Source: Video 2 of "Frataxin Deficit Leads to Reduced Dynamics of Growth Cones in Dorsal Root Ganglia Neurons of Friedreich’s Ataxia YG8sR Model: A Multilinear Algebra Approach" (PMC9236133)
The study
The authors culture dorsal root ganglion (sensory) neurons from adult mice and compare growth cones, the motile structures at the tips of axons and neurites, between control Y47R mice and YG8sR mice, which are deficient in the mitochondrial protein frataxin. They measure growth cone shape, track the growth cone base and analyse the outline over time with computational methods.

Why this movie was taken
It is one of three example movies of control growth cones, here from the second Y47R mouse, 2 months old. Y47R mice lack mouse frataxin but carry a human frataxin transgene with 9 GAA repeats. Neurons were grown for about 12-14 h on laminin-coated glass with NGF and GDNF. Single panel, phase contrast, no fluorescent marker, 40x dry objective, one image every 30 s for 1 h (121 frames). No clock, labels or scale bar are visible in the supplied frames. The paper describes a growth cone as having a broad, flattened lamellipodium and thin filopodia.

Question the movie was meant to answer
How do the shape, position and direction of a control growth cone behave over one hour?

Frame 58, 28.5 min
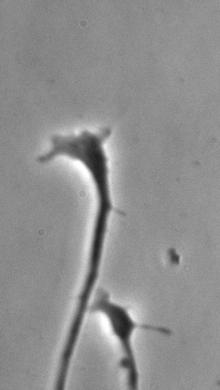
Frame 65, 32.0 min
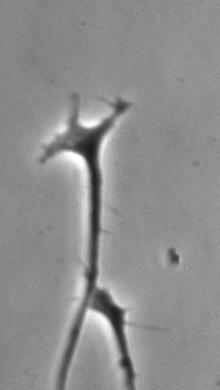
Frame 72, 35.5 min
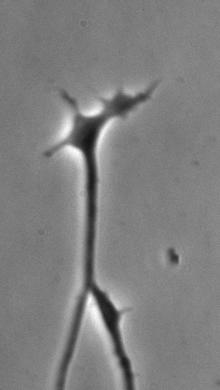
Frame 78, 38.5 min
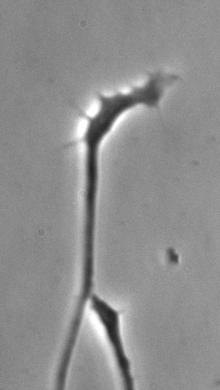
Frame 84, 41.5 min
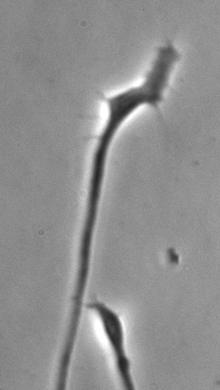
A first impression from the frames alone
A neighbouring growth cone appears to hold a kink in another neurite's shaft, and the kink relaxes on release. Seen: contact is apparent from about 28.5 min and the shaft becomes a clear Y by 35.5 min. The kink moves with the narrowing contact, then softens within a couple of minutes of release near 40 min. Known: paired axons can zip and unzip through competition between adhesion and tension. Inference: the growth cone exerts or resists lateral force on a shaft. The bend began just before contact, so contact is not its only cause.

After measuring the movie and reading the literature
Neighbouring nerve tip may pin a bent shaft
In one filmed encounter, a nerve fibre bent sharply where a second growing nerve tip touched it, and moved back sideways and straightened over about four minutes as the tip slipped off, as if the tip had been holding it.

What is missing comes first. Nothing here was cut, blocked or measured as force, so whether the neighbour holds the shaft is an inference from one event in one pair of neurites.

A second neurite's growth cone meets the filmed shaft at about 28.5 min, narrows to a thin point and lets go at about 40 min. I tracked the shaft's centreline and corrected it with a fixed piece of debris.

The observation holds. The shaft already had a shallow bend of about 10 degrees, some 15 pixels above the later contact. Soon after contact, the sharpest bend jumped to the contact level and grew to about 25 degrees by 37.5 min. As the contact narrowed, slid and broke, it fell to 13 degrees at the first visible gap and 4 degrees at 42.5 min. Drift and tracking noise are well under the 10-pixel movement.

During attachment the junction moved 2.5 pixels toward the neighbour, while the upper shaft swung the other way and added 3.7 pixels of bow. That looks more like a held point than a strong pull. During release the junction moved 10 pixels away from the neighbour, while the line between the traced ends moved 0.6 pixel. The kink did not vanish merely because the upper shaft swung into line; the held point went back.

Several measurements go against the reading. Relaxation began one to two minutes before the visible gap, while the main growth cone turned right; raised tension could have straightened the shaft. The neighbour's small outward movement at release reversed within a minute or two. A bump higher on the shaft may be a separate attachment, and kept 9-10 degrees of bend until 41.5 min. A shaft in Video 3 straightens with no neighbour. When the same neighbour re-attached, the shaft took a sideways jog of 7-8 pixels, which disappeared as contact narrowed, but no lasting angle. So one of two contacts shows the kink. None of five other movies, sampled not watched in full, offers a test.

In the source paper, the passages and Figures 1-4 that I saw do not discuss this; Figure 5 and Images 2-4 were not opened. The physics is known: PMC5478281 shows zippering through adhesion against tension, sideways vertex shifts on release, and lateral protrusions that pull nearby axons. What is left is a single growth-cone-on-shaft example. I rate it a modest new case of a known kind.

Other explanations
1. The main growth cone's turn straightens the shaft. For: x at y=145-160 starts moving right at frames 75-80, overlapping the start of relaxation; Video 3 straightens alone. Against as pure geometry: the chord moved 0.6 px while the junction moved 10.1 px. Raised tension is not excluded, either peeling the neighbour off a load-bearing contact (about 45% that it triggered release) or straightening a shaft on which the neighbour bore no load (about 20%).
2. A substrate adhesion of the shaft holds the kink. For: bend and bump at y about 272, about 15 px above the contact, seen before contact and again at frames 80-84. Against: the main apex at frames 64-78 lies at y=279-289, at or just above the contact, and shifts there when contact forms. Likely explains the first 10 deg; about 12% as the whole explanation. A substrate anchor letting go at the same time cannot be seen in phase contrast.
3. Drift, phase halo or tracing drawn onto the neighbour. Against: drift and jitter are far below 10 px and the bend is plain in raw frames. A 1-2 px bias at the junction in frames 64-76 is possible, which matters for the 2.5 px growth figure. About 3%.

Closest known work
PMC5478281 (eLife 2017, axon zippering; opened, passages read), the nearest. Same: axons meet at a Y vertex whose angle and position follow adhesion against tension; pulling drives unzippering; on release of a pipette the vertex shifts strongly sideways to balance lateral force; thin lateral protrusions from shafts attach to nearby axons and pull on them. Differs: embryonic olfactory explants and shaft-shaft zippers. What is left as new is only one spontaneous example with a growth cone end-on to an adult sensory shaft. Its introduction cites earlier studies of growth cones interacting with axons, which I did not open and which may already show this.
PMC4624864 (traction force of DRG growth cones; listing only): force on substrate, not on a neighbour's shaft.
Four searches (37 among five run with 35) gave no closer case; this does not prove absence.

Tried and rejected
Tracing the shaft after frame 93 as one line failed because the neighbour lay over it; the second contact was therefore fitted as two straight segments, and the 50.9 deg value at frame 94 was discarded. The 8-14 deg local bends at frames 88-93 may be contaminated by the neighbour and are not used. Neighbour recoil as a tension test was inconclusive. Geometric swing of the upper shaft as sole cause was rejected by the chord partition. Stage movement was rejected for the first contact. My first draft said 94% of the lost bow came from the junction; the partition in a check shows it is all of it.

